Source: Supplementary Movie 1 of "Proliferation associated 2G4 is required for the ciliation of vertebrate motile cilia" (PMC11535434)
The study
The authors inject Xenopus laevis embryos with antisense morpholinos (MOs) that block translation of Pa2G4, with or without Pa2G4 mRNA as a rescue, and examine motile cilia, including those of multiciliated cells (MCCs) in the larval epidermis.

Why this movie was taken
It is the control of a set of three high-speed recordings (control MO, Pa2G4 MO, rescue). The label "ConMO" means the embryo received control morpholino. It shows the multiple cilia of a representative MCC in a living embryo at about stage 32, on an upright microscope with a fast digital camera. The image is greyscale with a single panel; no fluorescent marker is described for it, and it looks like transmitted light, though the paper does not name the contrast method. Recorded at 300 frames per second, 1500 frames over 5 s; the printed clock runs from 0.00 to 4.99 s. Scale bar 5 µm.

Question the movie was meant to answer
What do the cilia of an MCC do over 5 s in a control embryo?

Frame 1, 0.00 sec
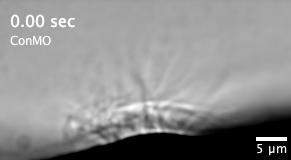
An epidermal multiciliated cell is seen in profile at the edge of a living tailbud embryo, with opaque, probably yolk- and pigment-rich tissue beneath and water above. From other work, such a cell carries hundreds of motile cilia about 14.5 µm long that beat at roughly 20 to 30 Hz [PMC7616087]. Dynein arms, powered by ATP, slide the doublet microtubules of each 9+2 axoneme and bend the cilium through an extended effective stroke and a compact recovery stroke close to the surface. Because basal bodies share an orientation, the strokes add up to a directed flow over the skin. The control morpholino should leave Pa2G4 intact, so this cell sets the baseline for judging whether losing Pa2G4 alters ciliation or beating.

The cell is already well ciliated: shafts fan out into the water, some standing about 10 µm above a textured band that covers the tissue edge. That band could be mistaken for a domed apical surface, but its strands make it more likely a dense layer of low-lying cilia, with the true surface at the opaque edge. The shafts lean at different angles, which probably combines the curvature of the cell with cilia caught at different stroke phases. A single frame cannot show beating; the coming frames must reveal whether these shafts swing, how fast, and whether neighbours move together.

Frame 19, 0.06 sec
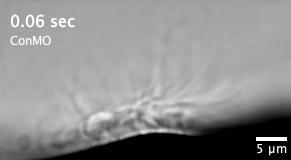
The cilia are beating: in about 50 ms, well-extended shafts swing from near-upright over the middle of the cell down toward the flank away from the tangle, ending low over the skin. Straight, far-reaching cilia moving this way suit the effective stroke, when dynein-driven sliding pushes most water. On the tangled flank, a hooked cilium rises at about 0.03 sec, probably leaving recovery, and another shaft stands up behind the first and tilts the same way. Neighbours thus share a direction but differ in phase, consistent with aligned basal bodies, though one pass cannot establish a metachronal wave.

The textured band over the cell changes its outline within these milliseconds while the opaque tissue edge stays almost still. A membrane dome would not remodel so fast, so the band is mostly cilia folded near the surface, and the apical membrane lies at or close to the opaque edge. No full cycle can be timed yet.

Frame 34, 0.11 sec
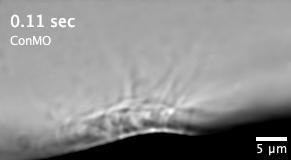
Successive groups of cilia are passing through the same stroke, so the cell keeps pushing water toward one flank. The shafts upright over the middle at 0.06 to 0.07 sec lean over by 0.08 to 0.09 sec. Meanwhile, on the formerly tangled flank, curled cilia unfold at 0.07 sec and lean backward as extended shafts by 0.09 sec. By 0.11 sec upright shafts stand nearer the middle and that flank has few raised cilia, the rest probably folded low in recovery.

Upright groups recur over the cell roughly every 50 to 70 ms, but this need not be one beat. The cilia differ in phase, so several groups can pass through the upright position during a single cycle, and none has yet been followed back to its starting posture. The beat rate is therefore still open. The 2 to 3 µm shift of the upright place between 0.10 and 0.11 sec is likewise what tilting shafts would produce on their own, so it is no evidence for a travelling wave. Some shafts continue down into the band at 0.09 to 0.10 sec, supporting the view that much of it is cilia.

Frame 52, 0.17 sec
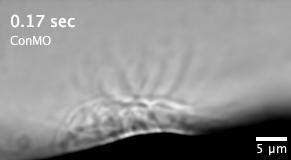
The cilia complete another sweep and begin the next, so both halves of the beat can now be followed, though in different cilia. The group leaning forward at 0.11 sec stays fairly straight as it tilts lower at 0.12 and 0.13 sec and lies almost flat by 0.14 sec, the end of an effective stroke. From 0.14 to 0.17 sec the reach of this low bundle shrinks by several micrometres toward the cell, which fits recovery: the bend probably travels tipward and draws the shaft back near the surface, where it drags little water backward.

Meanwhile, the next cilia lean backward at 0.14 sec, stand over the middle at 0.15 to 0.16 sec, and fan out with curved lower shafts at 0.17 sec. These rise while the earlier bundle is still low and retracting, so they are probably another group in a different phase, not the same cilia already back for a second stroke. The 50 ms between backward-leaning groups at 0.09 and 0.14 sec is therefore the spacing between groups and not a beat period. Their bases cannot be followed separately through the band, so the order in which neighbours fire, and hence any wave, cannot be read here.

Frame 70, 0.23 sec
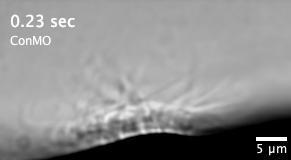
The cell runs one clear effective stroke while the rear flank reloads for the next. Mid-cell cilia stand nearly straight and upright at 0.18 to 0.19 sec, tilt together at 0.20 to 0.21 sec, and lie low toward the front flank by 0.23 sec. Their mean lean swings from about 80° to 40° above horizontal in the 30 ms from 0.19 to 0.22 sec, roughly 1,400° per second. Staying extended suits dynein-driven sliding that bends mainly near the base, so the whole shaft pushes water. The near-parallel tilt also shows that close neighbours share a phase. At that speed a sweep from leaning backward to lying low would take about 80 ms.

Behind them, cilia curl close to the surface, as in recovery, then unfold leaning backward at 0.22 to 0.23 sec. Recovery and effective strokes thus overlap within one cell, and propulsion is probably almost continuous. At 0.18 sec front cilia lean forward while those behind stand upright. That order could come from a wave running against the stroke, but forward-leaning shafts are the only ones likely to reach over the front flank, so direction stays unsettled. No cilium has yet been followed back to its starting posture, so the beat rate cannot be given.

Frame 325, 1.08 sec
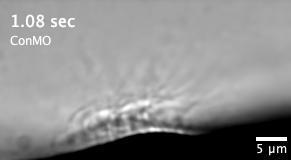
The cell keeps up the same beat after about 0.85 s more, and its full cycle can now be timed. Over this first second the arrangement of cilia resembles itself best after about 0.24 s, at the rear, middle and front alike, and not after 0.05 to 0.12 s. Each cilium therefore beats about four times per second, while several out-of-phase groups pass upright within each cycle. This interval covers only three to four beats, slow beside the 20 to 30 Hz reported for Xenopus skin [PMC7616087], if the printed clock is right. No stalled patch or loss of cilia appears, and tips still reach roughly 10 µm above the band, so ATP supply and axonemal machinery probably sustain the beat.

Between strokes, cilia pack down closely. At 0.88 sec a long, straight bundle lies almost flat over the front flank while parallel strands run along the surface behind it, and at 0.97 sec a curled strand loops within the band. Strands in the band travel rearward at roughly 50 to 100 µm/s, opposite to the raised shafts. This fits recovering cilia, and at that pace the return takes most of the cycle. The fans at 0.94 and 1.05 sec show mixed stroke phases but do not settle wave direction.

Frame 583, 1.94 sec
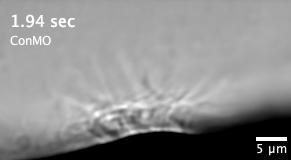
The cell is still beating in the same pattern after a further 0.86 s, with the cycle still close to 0.24 s and no visible loss of reach, change of stroke direction or quiet patch. This steadiness is consistent with ATP supply and dynein activity keeping up with demand. At 1.83 sec straight shafts lean toward the front flank, and at 1.88 sec a bundle lies low there, as at the end of an effective stroke. By 1.94 sec other cilia are leaning backward over the rear and middle, ready to sweep, while those at the front lean forward, so the cilia remain spread across stroke phases.

At 1.91 sec one shaft or tight bundle can be followed from near the tissue edge through the band into the water. The cilia are therefore probably rooted near the band's base, and the 10 µm seen above the band misses their lower few micrometres. Movement fades out about 15 µm above the tissue edge, close to the 14.5 µm reported for these cilia [PMC7616087], though overlap could join separate cilia in any one frame. Wave direction remains unresolved.

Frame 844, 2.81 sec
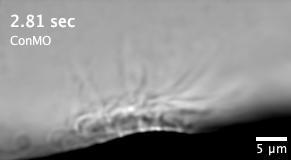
The cell holds its beat, still with a cycle of about 0.24 s, through about 0.87 s more, and there is now direct evidence that water moves in the stroke direction. A small particle drifts past between 2.51 and 2.62 sec, staying visible throughout as it travels about 20 µm at a steady 180 µm/s or so. It passes about 22 µm above the skin, well beyond the ciliary tips, so the flow extends past the cilia themselves. Neighbouring multiciliated cells probably contribute: from other work, distant cells sustain the flow far above a bundle [PMC7616087].

The recovery shape is clearer too. At 2.72 sec one strand, probably a cilium or tight bundle, rises from near the tissue edge and hooks sharply forward inside the band, and the arch shifts rearward by a few micrometres from 2.70 to 2.76 sec. This fits a base already returning while the distal shaft still points forward, before the bend reaches the tip. By 2.81 sec cilia loop low at the rear, others stand upright mid-cell, and front shafts lean forward, so stroke phases remain spread. Reach and direction look unchanged, while wave direction stays unresolved.

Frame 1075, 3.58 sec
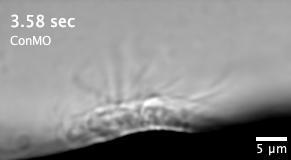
The cell's beat persists after another 0.77 s, with the same stroke direction, cycle length and reach and no stalled region, so the axonemes still show no sign of failing. At 3.58 sec cilia curve backward at the rear, stand upright over the rear-middle, and lean progressively forward toward the front, the same spread of stroke phases as at 2.81 sec.

At 3.41 sec a smooth strand about 15 µm long lies over the band. That is close to the length of one cilium, so it is probably a single cilium or tight bundle lying nearly flat at the end of its stroke or in recovery. Different shafts are raised then than in the fan at 3.52 to 3.55 sec, but the overall amount of raised cilia is ordinary at both 3.41 and 3.55 sec. The cell is therefore not switching between full and empty phases, as it would if all its cilia beat in step. The crowded low band, with strands moving rearward more slowly than raised shafts sweep forward, suggests that cilia spend much of each cycle near the skin in a recovery longer than the effective stroke. Wave direction remains unresolved.

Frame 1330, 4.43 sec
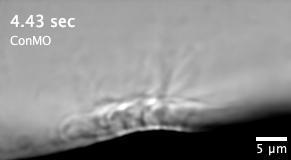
The cell is still beating with the same direction and reach after another 0.85 s. The tissue beneath it creeps outward by only about 0.1 µm in this time, and the same creep appears along the skin ahead of the cilia, so the embryo or its mount is probably shifting slightly as a whole without disturbing the rhythm.

The clearest new evidence concerns alignment. At 4.23 sec several front cilia, a few micrometres apart, stand nearly parallel and lean forward together, close in phase and sharing a beat plane. Such order is expected when basal bodies point the same way, and it makes curvature alone a less likely cause of the fanning seen at other moments. By 4.26 to 4.29 sec other cilia lean backward over the rear-middle, ready to sweep.

At 4.43 sec a group of shafts stands over the front-middle, while a rounded loop lies at the rear and strands arch forward within the band, probably cilia in recovery. Raised and recovering cilia thus coexist again. Close neighbours move together, but the cell as a whole does not beat in unison. Wave direction remains unresolved.

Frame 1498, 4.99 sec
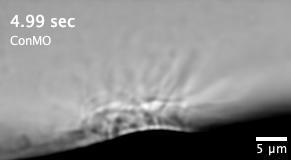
The cell is still beating at the end of the recording, in the same direction and with much the same reach, so its axonemes and ATP supply have probably sustained the rhythm throughout. At 4.82 sec cilia lean backward at the rear, stand upright mid-cell and lean forward at the front. By 4.99 sec several nearly parallel shafts lean forward together while others lie lower over the front flank, so close neighbours share a phase while the cell as a whole spans the stroke.

The rear loop seen at 4.43 sec recurs in almost the same place at 4.87 sec, nearly two cycles later, suggesting that cilia repeat a similar recovery path. At 4.79 sec a strand rises from the tissue edge where the band thins, further support for cilia rooted there.

This control cell thus shows continuous, directional, partly coordinated beating at about four cycles per second on the printed clock, with the cycle in this last stretch (about 0.23 s) close to that of the first second. Wave direction remains unresolved, and only the knockdown and rescue recordings can test Pa2G4's role.

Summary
An epidermal multiciliated cell moves water by beating many cilia in a shared direction. From other work, dynein sliding bends each axoneme, and aligned basal bodies set the stroke direction. Here the cilia are already extended at 0.00 sec. Between 0.18 and 0.23 sec a group goes from upright to low over the front flank, staying fairly straight, as in an effective stroke, turning at about 1,400° per second. From 0.14 to 0.17 sec a low bundle draws back toward the cell, probably in recovery, while others rise. The band beneath the raised shafts is mostly cilia near the surface, and strands in it move rearward at roughly 50 to 100 µm/s, as expected of recovery. Movement reaches about 15 µm above the tissue edge, close to the 14.5 µm length reported for these cilia [PMC7616087]. The arrangement of cilia repeats about every 0.24 s from the first second to the last, with no lasting loss of reach or reversal, so the motor machinery probably sustains the rhythm. A particle carried about 20 µm between 2.51 and 2.62 sec shows that water moves with the stroke. The tissue edge drifts outward by about 0.6 µm over the 5 s.

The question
The cilia of this control cell beat continuously and directionally for 5 s, with near neighbours partly in phase and the cell as a whole spread across the stroke. Each cycle takes about 0.24 s, roughly four beats per second on the printed clock; upright groups recur every 50 to 70 ms only because several out-of-phase groups pass within one cycle. This is slow beside the 20 to 30 Hz reported for Xenopus skin [PMC7616087]. If the 500 distinct images were really taken at 300 per second, the movie would span only 1.7 s and the rate would be about 13 per second, so the absolute rate depends on the clock. Overlapping cilia prevent full tracking of one cilium, and wave direction is unresolved. One control cell cannot show what Pa2G4 does. In the companion recordings the knockdown cell's cilia stand fairly straight and barely sway, without this moving band, while the rescued cell beats with a cycle of about 0.16 s on the same kind of clock, but each is a single cell.

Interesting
First, the cell is never quiet: the amount of raised cilia varies by about a quarter around its mean, and even at its lowest many shafts stand clear. Neighbours may synchronise locally while the cell as a whole stays spread in phase, which would smooth the flow; from other work, cilia in one Xenopus cell are seen throughout the beat cycle at any instant [PMC7616087]. I am moderately sure, because focus and overlap blur the count. Phase maps from top-view recordings, repeated in more viscous medium, would test it.

Second, the particle moved steadily at about 180 µm/s some 22 µm above the skin. That it is one particle is clear; how much of its speed this cell supplies is not, because distant ciliated cells also drive flow at that height and only one particle was followed. Its absolute speed also depends on the clock. Tracer beads, with and without neighbouring ciliated cells, would measure this cell's contribution.

Third, the tissue edge shows a small, rapid jitter of under 0.1 µm on top of its drift. Much of it is shared with the skin ahead of the cilia, while specks fixed in the image stay still, so the tissue or its mount probably moves as a whole and the apical surface is not simply rocking locally. One component lies close to the beat rate, so reaction to the beating is possible, as are vibration and cilia altering the edge optically. Confidence is low. Recording the edge before and after stopping dynein would separate these.

